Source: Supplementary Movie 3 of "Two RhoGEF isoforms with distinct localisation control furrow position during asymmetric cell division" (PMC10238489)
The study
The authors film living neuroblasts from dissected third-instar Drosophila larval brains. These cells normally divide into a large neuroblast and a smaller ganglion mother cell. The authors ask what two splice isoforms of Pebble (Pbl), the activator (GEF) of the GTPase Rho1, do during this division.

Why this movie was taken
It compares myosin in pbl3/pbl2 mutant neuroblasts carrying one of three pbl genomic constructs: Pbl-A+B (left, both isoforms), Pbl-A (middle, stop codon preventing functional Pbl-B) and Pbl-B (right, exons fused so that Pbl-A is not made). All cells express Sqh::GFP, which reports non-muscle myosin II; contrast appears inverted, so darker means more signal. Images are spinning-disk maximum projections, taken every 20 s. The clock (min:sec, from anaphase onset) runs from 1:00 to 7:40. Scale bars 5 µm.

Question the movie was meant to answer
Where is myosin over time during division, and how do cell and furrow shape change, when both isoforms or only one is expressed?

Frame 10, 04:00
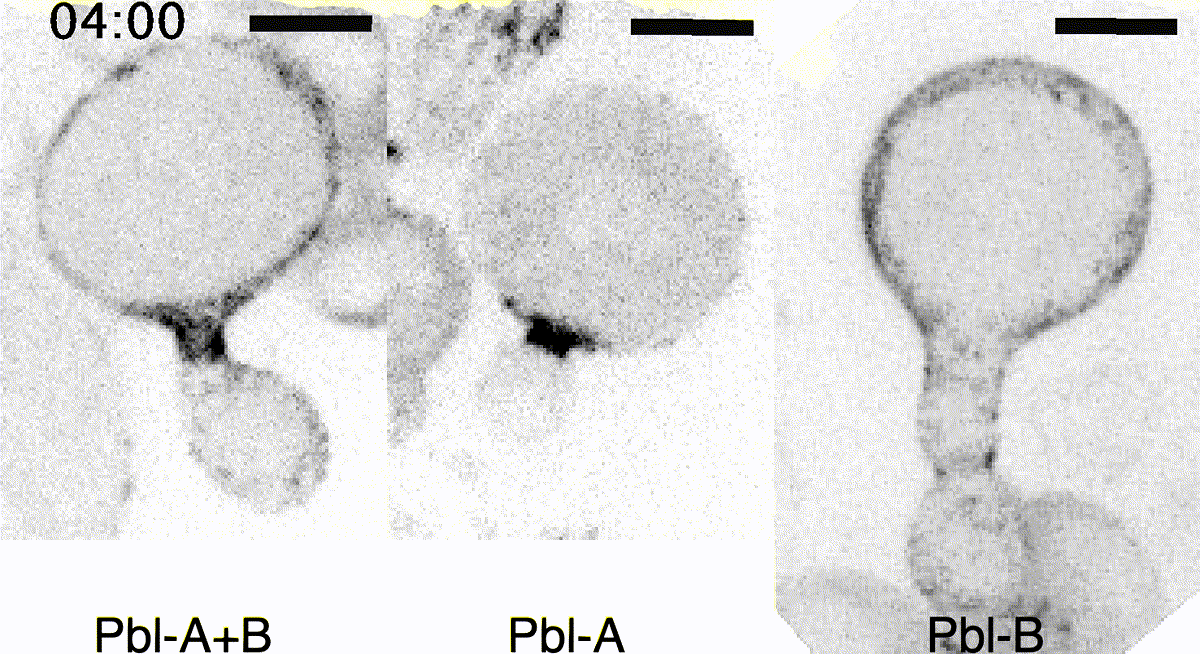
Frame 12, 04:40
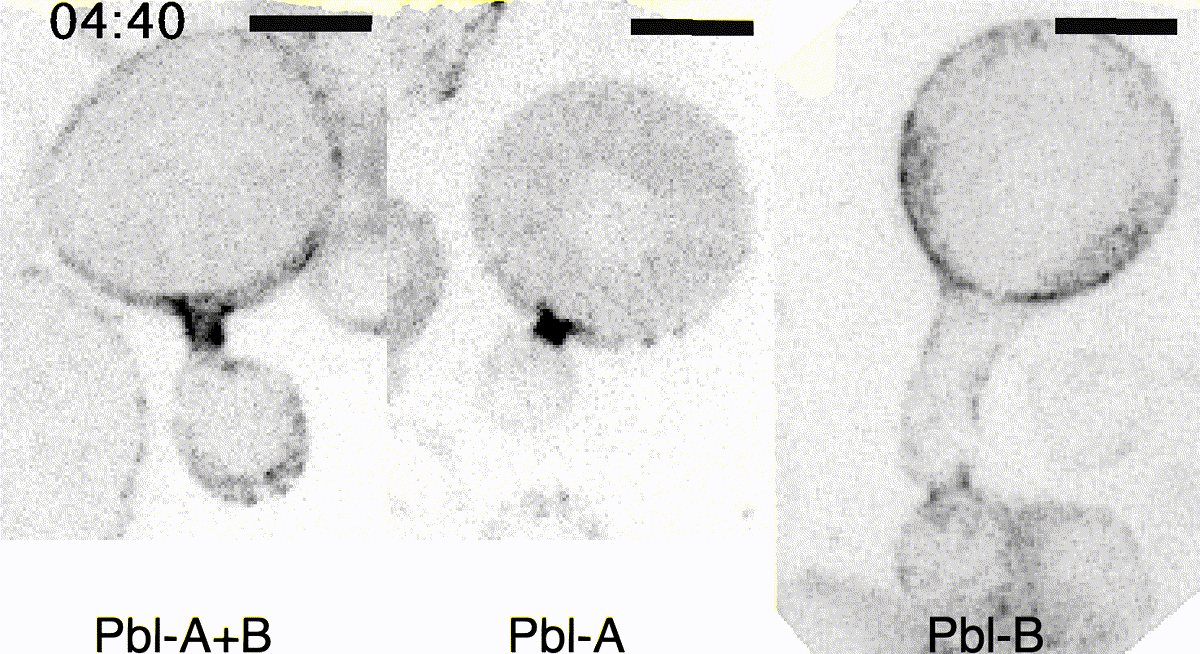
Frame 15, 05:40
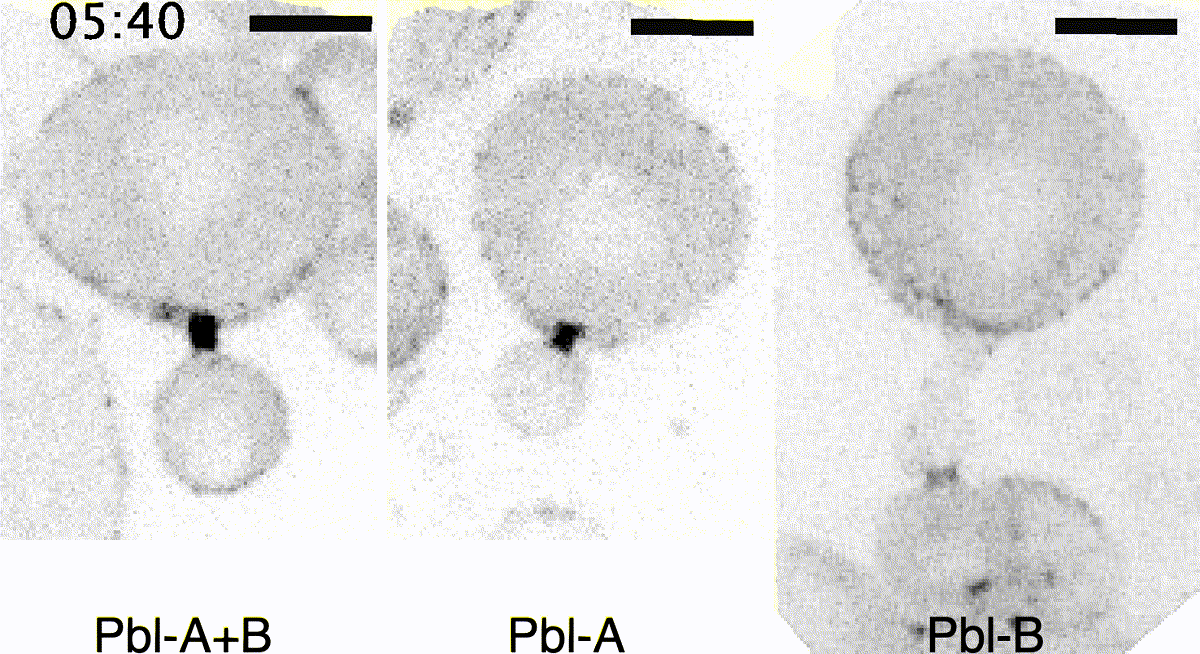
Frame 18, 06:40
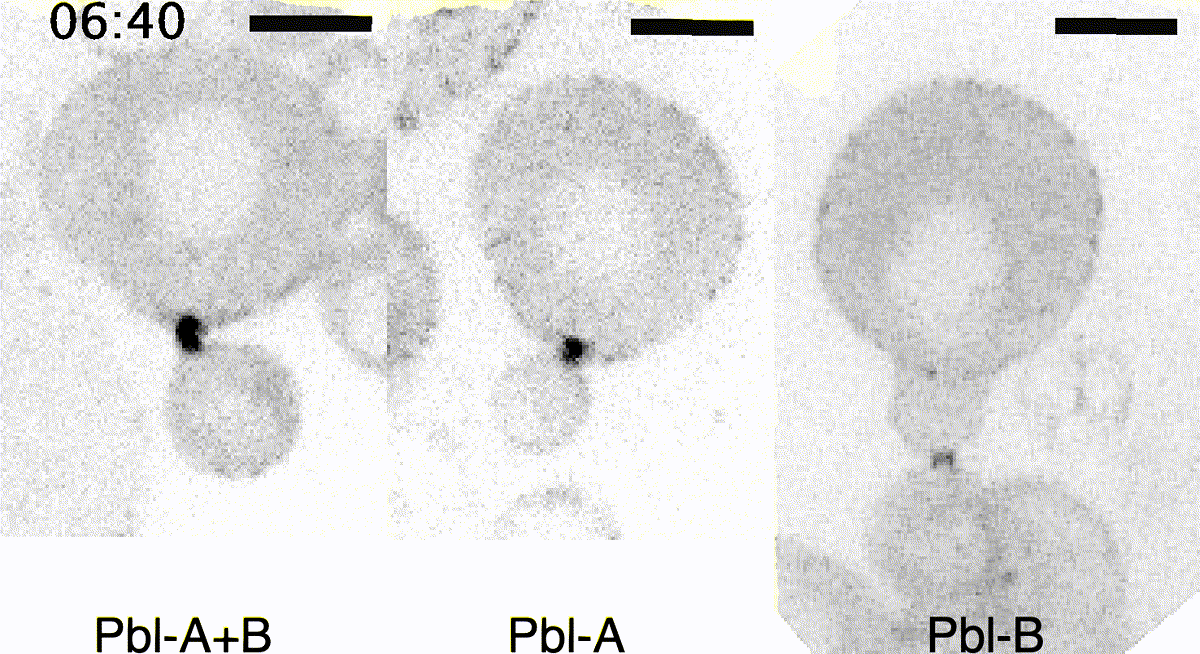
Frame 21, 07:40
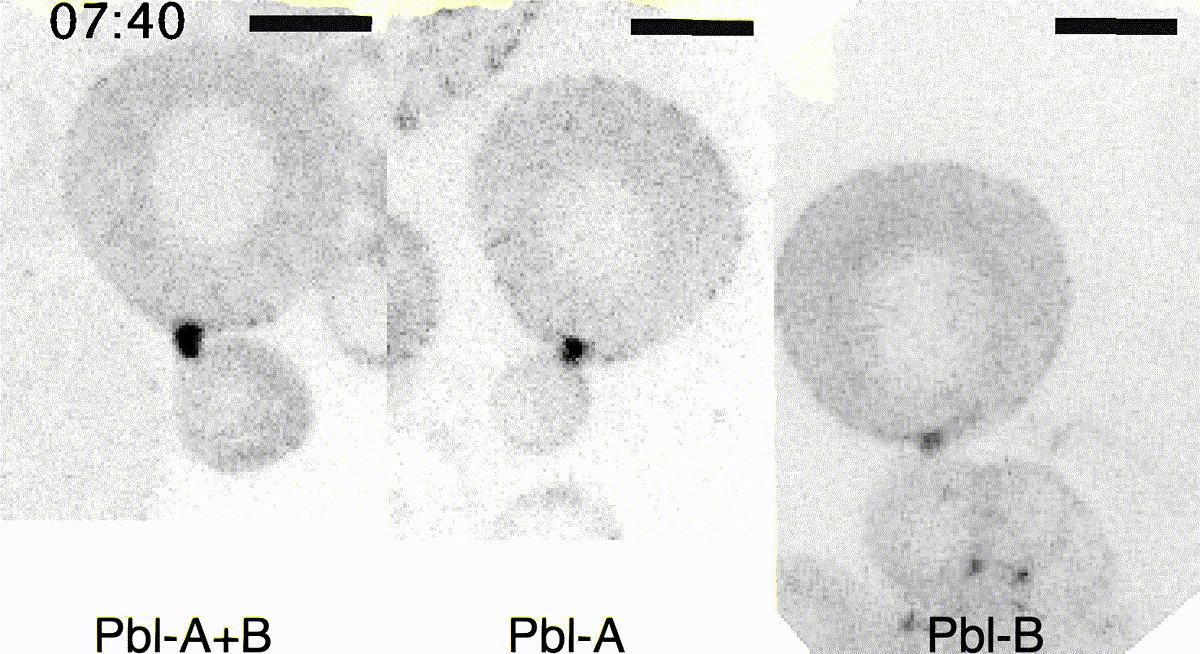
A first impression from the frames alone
A second constriction pinches off a lobe, then reopens while the true ring stays closed. Seen: the bridge narrows beneath the neuroblast's basal myosin crescent (4:40-5:40), appears as a separate lobe at 6:00, is broadly open at 6:20, and is absorbed by 7:20. The bud-neck ring keeps tightening throughout. Known: lateral myosin can form and resolve pseudo-furrows in neuroblasts with trailing chromatids. Inference: without Pbl-A, Pbl-B-dependent cortical myosin makes a misplaced, reversible constriction, and the cell corrects it by relaxing. Only the ring at the bud neck behaves irreversibly, perhaps because it is anchored to the midzone or to septins/anillin.

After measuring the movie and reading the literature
Fading cell bridge mistaken for a second pinch
In one dividing fly neural stem cell with only the Pbl-B isoform, the long tube joining the two daughters dims and blurs, shows a shallow waist in two frames and is then taken up by the larger daughter, but the images do not show a second pinch closing and reopening.

Not tested: the deciding experiment, full-depth membrane imaging of many Pbl-B cells, cannot be done here. Everything below rests on one cell in one projection.

A neuroblast with only the Pbl-B isoform spreads myosin over its whole cortex and draws its furrow into a long tube. The first reader thought the tube pinches a second time under the neuroblast, then reopens while the bud-neck ring stays shut.

Seen. At 4:20-4:40 the tube is nearly uniform, about 3.4-4.0 µm wide away from its joins; there is no waist. At 5:00 the whole tube fades: near its lower end it falls from 28.8 (4:00) to 11.3 grey levels above background, like a faint neighbouring cell (11.4), while neuroblast and bud stay bright. Summed signal drops at all six heights measured, and the edge blurs from 0.29 to 1.48 µm. No width can be trusted there. At 5:40 a waist of about 1.6-2.0 µm lies above a lobe of about 3.4 µm; at 6:00 it is 2.2 against 3.0-3.3; at 6:20 it is nearly gone; by 7:20 the neuroblast has taken up the lobe. No compact myosin spot marks the waist, whereas the bud-neck ring is a clear paired spot.

Against this reading: a waist appears at 5:40-6:00 at all three thresholds, and the summed signal then is lowest in mid-bridge, as a real narrowing would also give. Edge blur also rises with low signal and a slanted edge.

Inferred. A tube dimming along its whole length while both daughters stay bright is better explained by leaving the imaged depth (7 µm; cells above 11 µm) than by a local pinch. Rounding of the neuroblast and later loss of cortical myosin would be enough to draw the lobe back. Correction by relaxation, and anchoring of the lower ring, are untested.

Other cells. 0 of 3 other movies show closing and reopening. Movie 2's Pbl-B-only cell makes a tube but its marker leaves for the nucleus; Movie 4's RacGAP50C-depleted cell gives its outer tube to the bud. Supplementary Fig. 6a, in sparse frames, shows a tube and no trailing chromatid.

The paper reports the tubular shape. Fig. 4c skips from 5:20 to 7:20. In the review file a referee asked whether two rings form and noted that the neuroblast absorbs the tube; the authors said the pinching zone varies and either daughter absorbs it. Transient pseudo-furrows from ectopic rings are in PMC5569077.

Verdict: tube and resorption are real and already discussed; pinch-off and reopening is not established.

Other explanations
A. Real reversible constriction driven by Pbl-B-dependent myosin at the neuroblast base. For: the crescent at 4:40-5:20 precedes the waist; cortical myosin is gone when it widens; pseudo-furrows are known in this lab's earlier work. Against: no focused myosin at the waist, never seen closed, whole-bridge dimming, 1 cell, 0 of 3 other movies. About 15%.
B. Passive waist: the neuroblast rounds under whole-cortex tension and a softer lobe is sucked in when tension drops. For: myosin lines the whole cortex, then clears as the nucleus reforms. Cannot be separated from A without z or tension data. About 15% as the main cause; may accompany the leading explanation.
C. Real flattening or emptying of the bridge, then refilling: explains dimming, but the lobe is still about 3.4 µm wide while dim at 5:40. Under 10%.
D. Two separate contractile rings, as a referee asked: only the lower is seen as a compact ring. Under 5%.
E. Display or splice artefact: not supported by frame differences and steady bud and neuroblast levels.
Weights for A-D are rough and overlap.
Untested here: cell correction by relaxing, and anchoring of the lower ring by midzone, septin or anillin.

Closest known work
PMC10238489 (source, opened): same cell, tubular furrow and, in the review file, tube absorption and the two-ring question; no reversible upper constriction claimed. PMC5569077 (opened, passages around search words): nearest known. Prolonged cortical myosin forms broad lateral or ectopic rings whose partial, transient contraction makes pseudo-cleavage furrows with trailing chromatids; ectopic rings also form without them in Pbl-NLSmut cells. Same: Pbl-dependent ectopic, transient constriction. Differs: here the waist is at the bridge and no discrete ring is seen. Left as new: only a shallow two-frame waist in one cell, not established as a constriction. PMC4544045 (title and opening only): spindle-dependent and independent furrow pathways in neuroblasts.

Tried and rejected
Automatic neuroblast segmentation failed or printed nothing, so no neuroblast track is used. Threshold 6 merged the bridge with a faint neighbour. Local half-maximum width is unreliable near the bright crescent or in the dim bridge. Scripts in checks crashed and were redone as a check. Same-method check: a check recovers the plain tube at frames 10-12 and lobe widening at 17-19. Edge blur supports depth loss but is confounded by low signal and slant. Three searches found no report of a reopening upper waist; not exhaustive.

